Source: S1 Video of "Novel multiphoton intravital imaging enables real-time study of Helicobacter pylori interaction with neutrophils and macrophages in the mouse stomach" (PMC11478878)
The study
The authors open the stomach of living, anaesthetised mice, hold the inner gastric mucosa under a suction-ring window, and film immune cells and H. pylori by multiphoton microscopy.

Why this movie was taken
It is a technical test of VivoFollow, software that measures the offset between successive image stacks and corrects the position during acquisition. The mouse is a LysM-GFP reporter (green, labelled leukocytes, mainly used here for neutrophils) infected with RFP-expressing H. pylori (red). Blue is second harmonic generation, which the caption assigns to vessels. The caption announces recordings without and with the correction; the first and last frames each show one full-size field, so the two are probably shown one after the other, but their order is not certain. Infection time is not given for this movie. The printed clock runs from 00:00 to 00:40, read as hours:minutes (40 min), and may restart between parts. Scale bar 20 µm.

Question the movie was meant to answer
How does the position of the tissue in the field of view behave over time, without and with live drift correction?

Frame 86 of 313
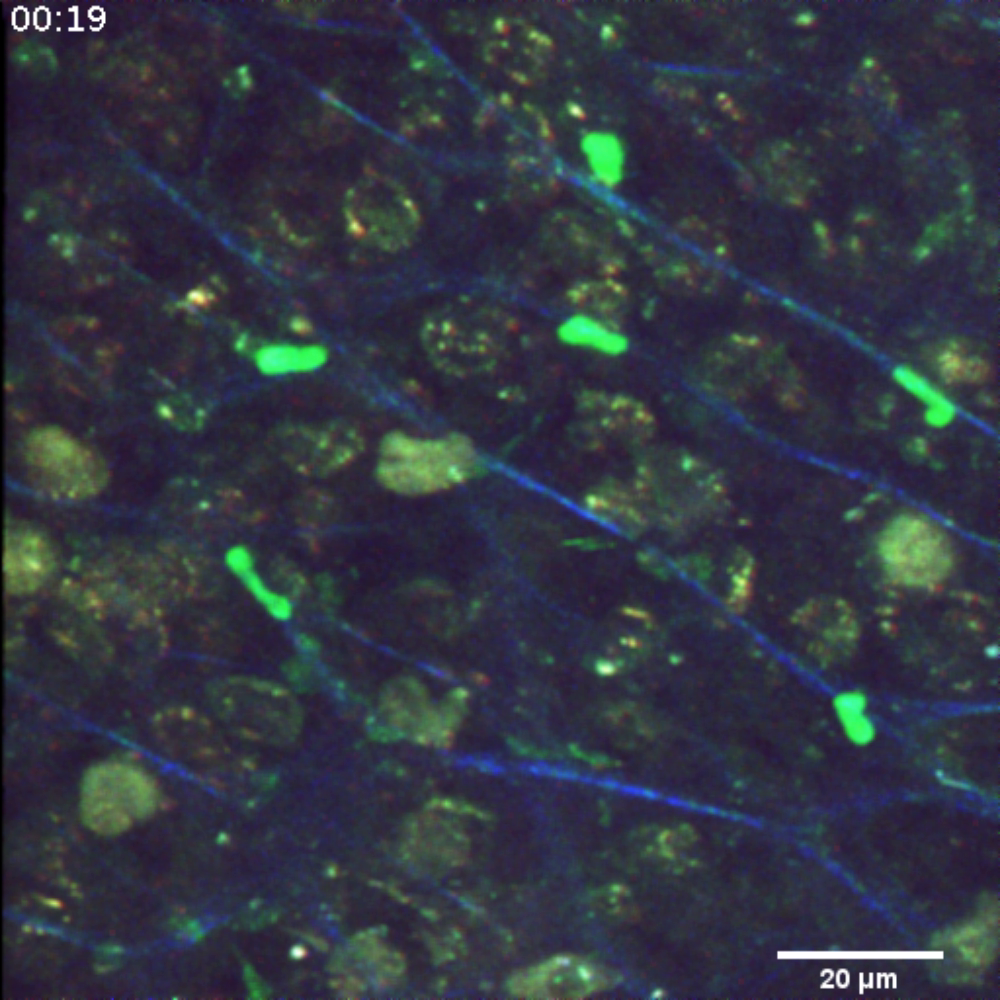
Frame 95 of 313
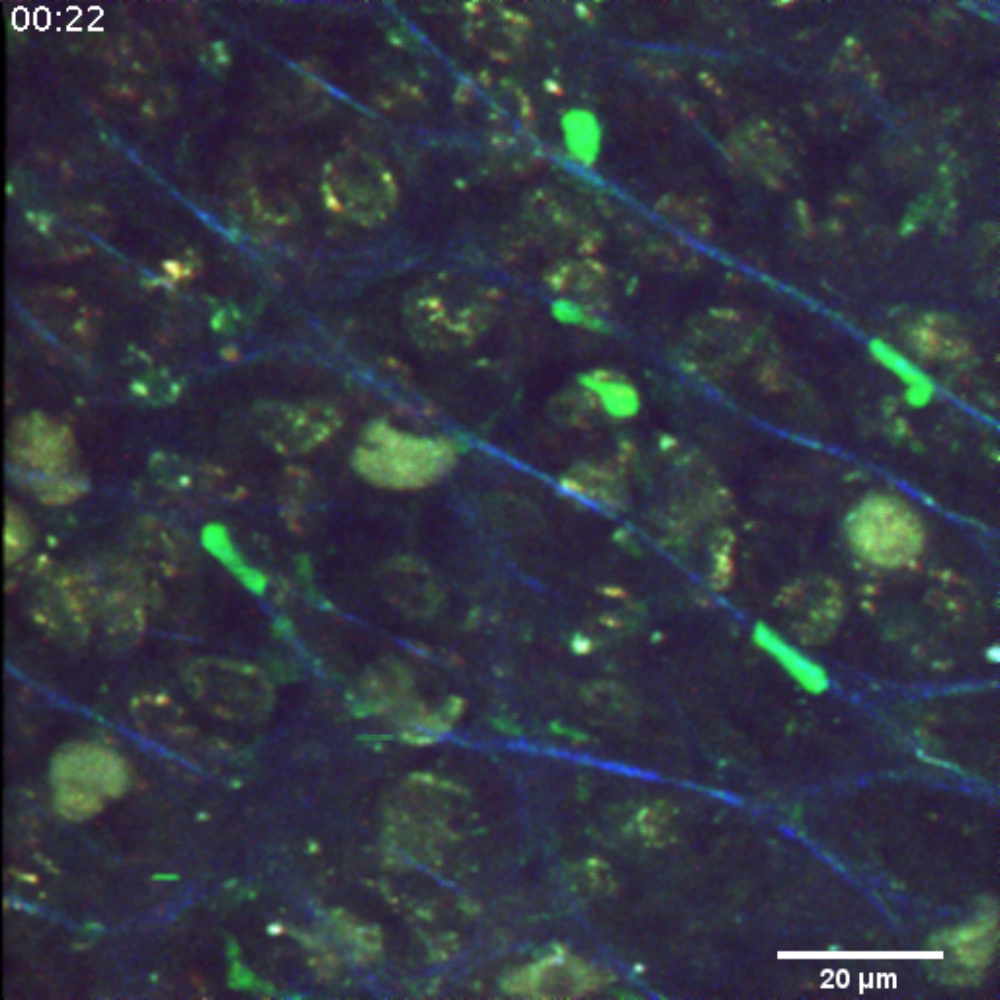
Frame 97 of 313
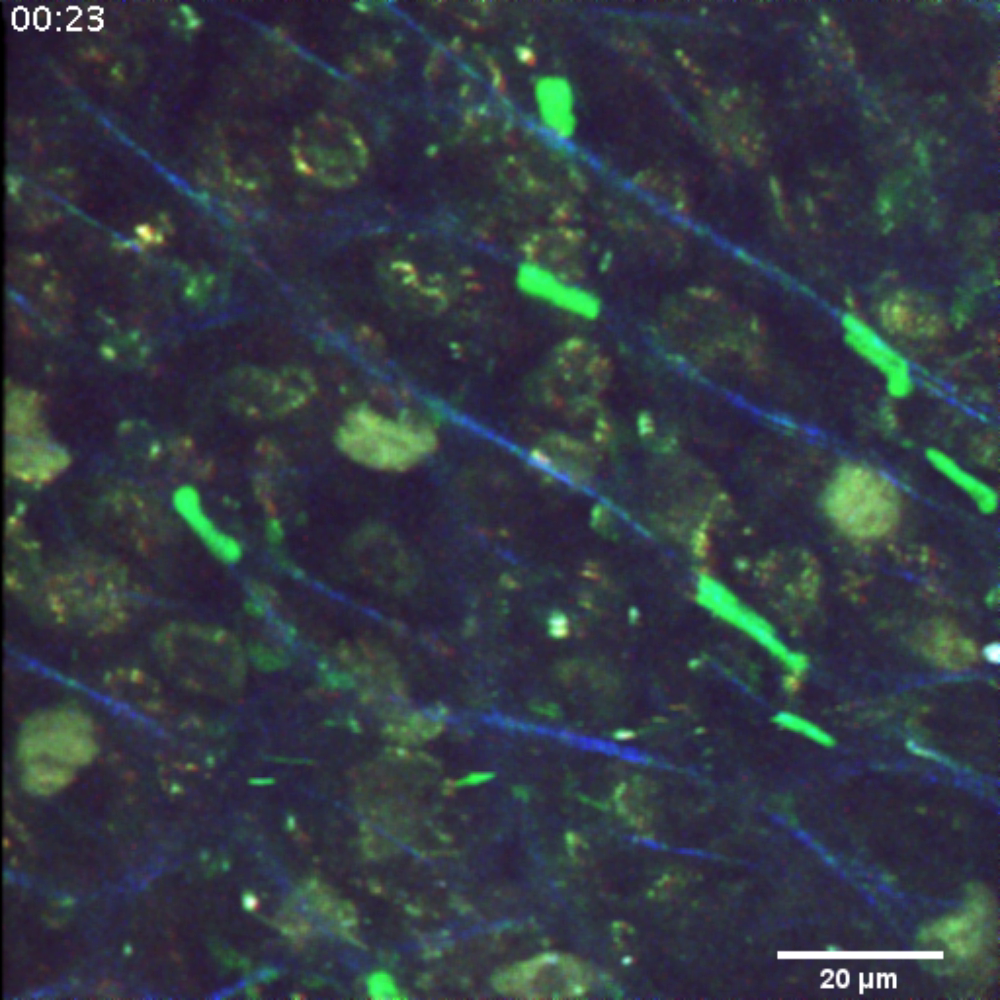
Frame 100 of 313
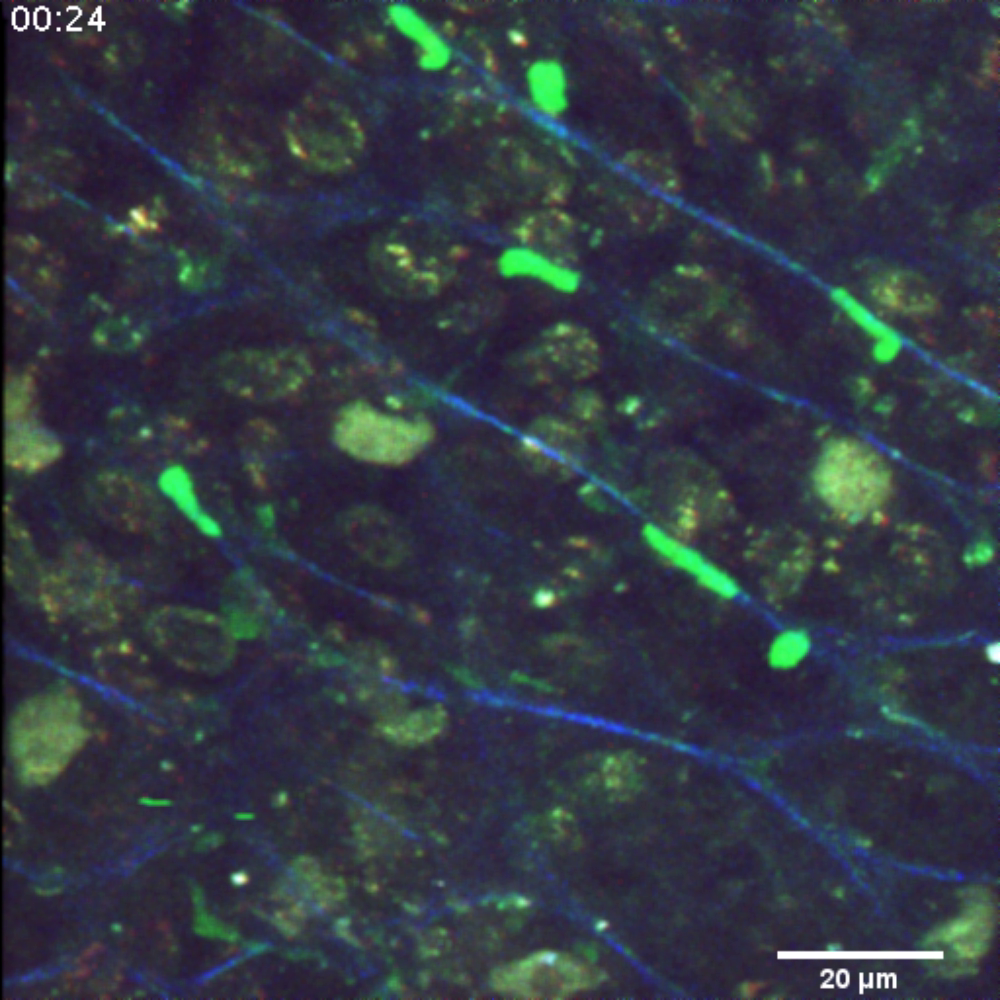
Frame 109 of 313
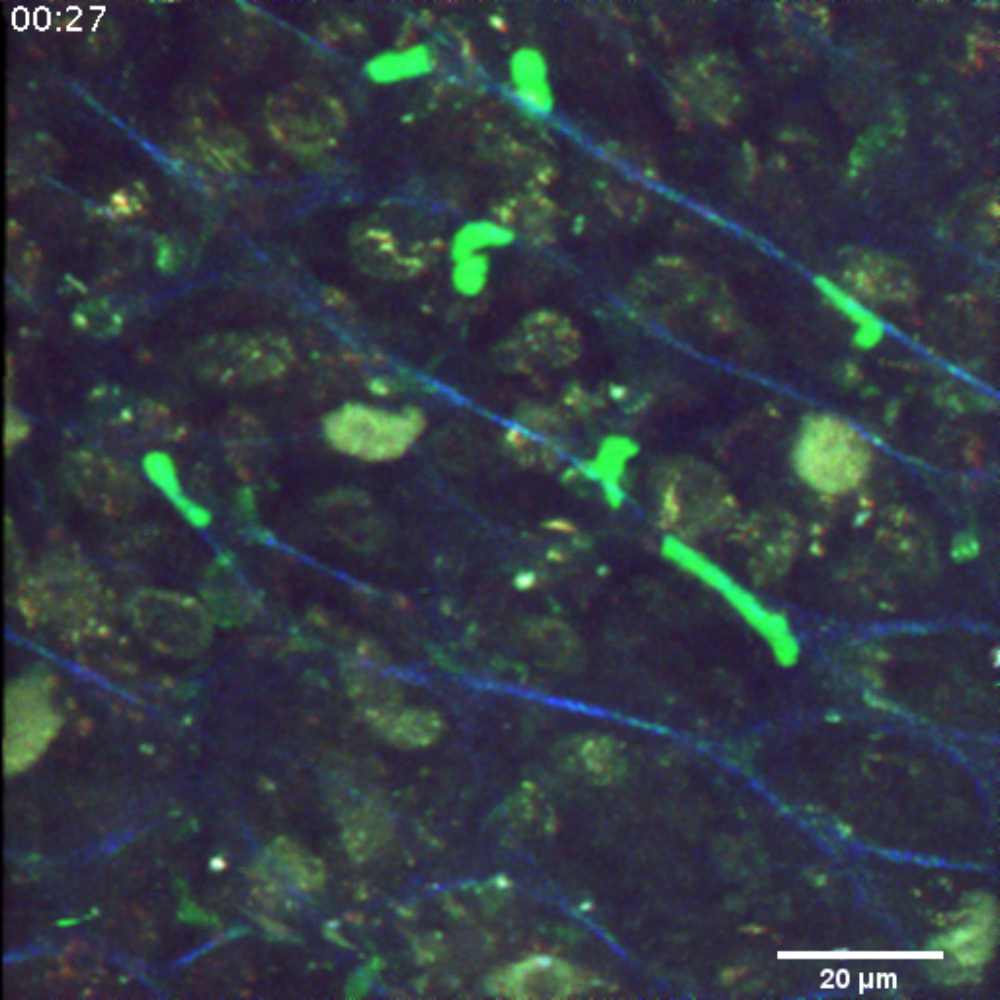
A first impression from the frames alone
Successive LysM-GFP cells enter at one fork, travel as a narrow train and turn off at one point. Seen: one cell leaves the fork, moves along the strand and turns off it (95-121). A 20-29 µm thin outline follows, divides near the same point and joins it off-strand (109-144). A third rod enters the same path later (141-153). Established: neutrophils can crawl inside capillaries and can share exit sites in other tissues. Inference: this is a preferred path, set by a capillary branch, a low-resistance gap or cues from leading cells.

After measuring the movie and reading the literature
Two immune cells take the same turn
In one recording of one live mouse stomach, two of two bright immune-cell bodies that squeezed along a thin strand turned off it at the same place, most simply because a small side branch was already there, although that branch is faint and not proven.

What is missing comes first. The recording has no vessel dye, depth or flow, and my test for a side branch that was there beforehand did not reach significance. The cause of the shared turn is therefore open.

What is seen is a shared route. After removing repeated pictures and the drift, a green cell waits at the fork (frames 86-89), moves up the strand at about 4.5 um per picture, one picture being about a minute, and leaves the strand near frame 109. A narrow rod, up to about 24 um long on its own, follows, slows at the turn (118-127), leaves at the same place (130-139) and ends against the first (141). So 2 of 2 arrivals turned off at one place. A third rod entered but covered about two thirds of the way. The rod's 'division' is a dim gap in one picture followed by a connected tail, so it may be one necked cell or two.

The simplest cause is an existing branch, which I put at 60%. A faint blue line leaves the strand at the turn in the average of frames 31-56, before any cell turned there, and the cells later travel beside it. But similar contrast occurred in 31% of random patches in one search and 11-21% in a stricter one, in which the earliest frames could not be scored. Blue also leaks into bright cells, and alignment is weaker in early frames. Crawling along fibres outside a vessel remains open, partly because cells lie beside strands rather than on them.

The exit-gap reading is not supported: cells widen after the turn but are as wide at the fork. A cue from the leader cannot be judged from one follower. The fork held cells in 2 of 19 pictures before frame 86 and 17 of 19 from frame 100, and the leader backed up; plugging is one possible reading, untested.

The paper uses the recording to show drift. Fig 2A displays the cells at 40 minutes without comment, and neutrophils are reported as counts and speeds. No other movie repeats the pattern, and S4 is part of this same recording.

Sausage-shaped neutrophils moving to and fro in capillaries are known (PMC4192594). At capillary forks 23 of 32 pairs separated and 9 stayed together (PMC7220926), so one same-branch pair is an ordinary minority outcome in a new organ. Interest is low.

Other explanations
1) Exit through a preferred gap or hotspot (about 17%). For: cells are wider and lobed after the turn (about 2.2-3.6 um against 1.5-2.0 um on the strand); hotspots used by successive neutrophils are known (PMC6456621). Against: cells are as wide at the fork (2.0-4.0 um), so width does not show exit; no wall marker.
2) Crawling outside vessels along collagen fibres (about 15%). For: SHG reports collagen, not a lumen; cells sit beside the strands, and near the upper strand 2-4 um away. Against: rods of 1.5-2 um and one-picture visits at the fork fit a vessel somewhat better; not excluded.
3) A cue left by the leader as the main cause (about 5%). For: same turn, then contact. Against: one follower cannot separate a cue from geometry; by chance at two equal branches it would match half the time.
4) Unrelated cells at different depths, drift or splicing (about 3%). Against: the route survives registration and fronts advance stepwise over distinct pictures. Depth overlap cannot be fully excluded in this flat display.

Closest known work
Nearest: PMC7220926 (passages read). Consecutive neutrophils at capillary bifurcations: 23 of 32 pairs in vivo separated, so 9 of 32 kept together. Same: successive cells at a branch. Differs: lymph node and liver, vessels known. Left as new: one same-branch pair in the stomach, the minority outcome already counted there.
PMC4192594 (passages read): neutrophils elongated like sausages crawl back and forth in skin capillaries near S. aureus without emigrating. Same: shape and reversal. Differs: organ, microbe, vessels labelled.
PMC6456621 (passages read): LysM-GFP neutrophils reuse entry and exit hotspots in cremaster venules. Same: successive use of one site. Differs: vessel wall and exit shown.
PMC10407253 (passages read): second-wave neutrophils cross near first-wave ones. Differs: endothelial monolayer under flow.
PMC8437435, PMC9672103 (abstract openings only): transmigration hotspots.
One stomach search returned only the source paper for stomach neutrophil imaging.

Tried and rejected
Proving the side branch by blue contrast: not significant in either null (31%; 11-21%), with the strand itself as a positive control at 33.2. An earlier version of the stricter null returned nothing. Counting cells by area: saturation leaves one or two cells open. Reading the division as real separation: dim gap in one picture only. Off-strand widening as proof of exit: fork cells are as wide. S4 as a repeat: same recording as S1. Comparing turn-offs with random tracks: only 2 arrivals.

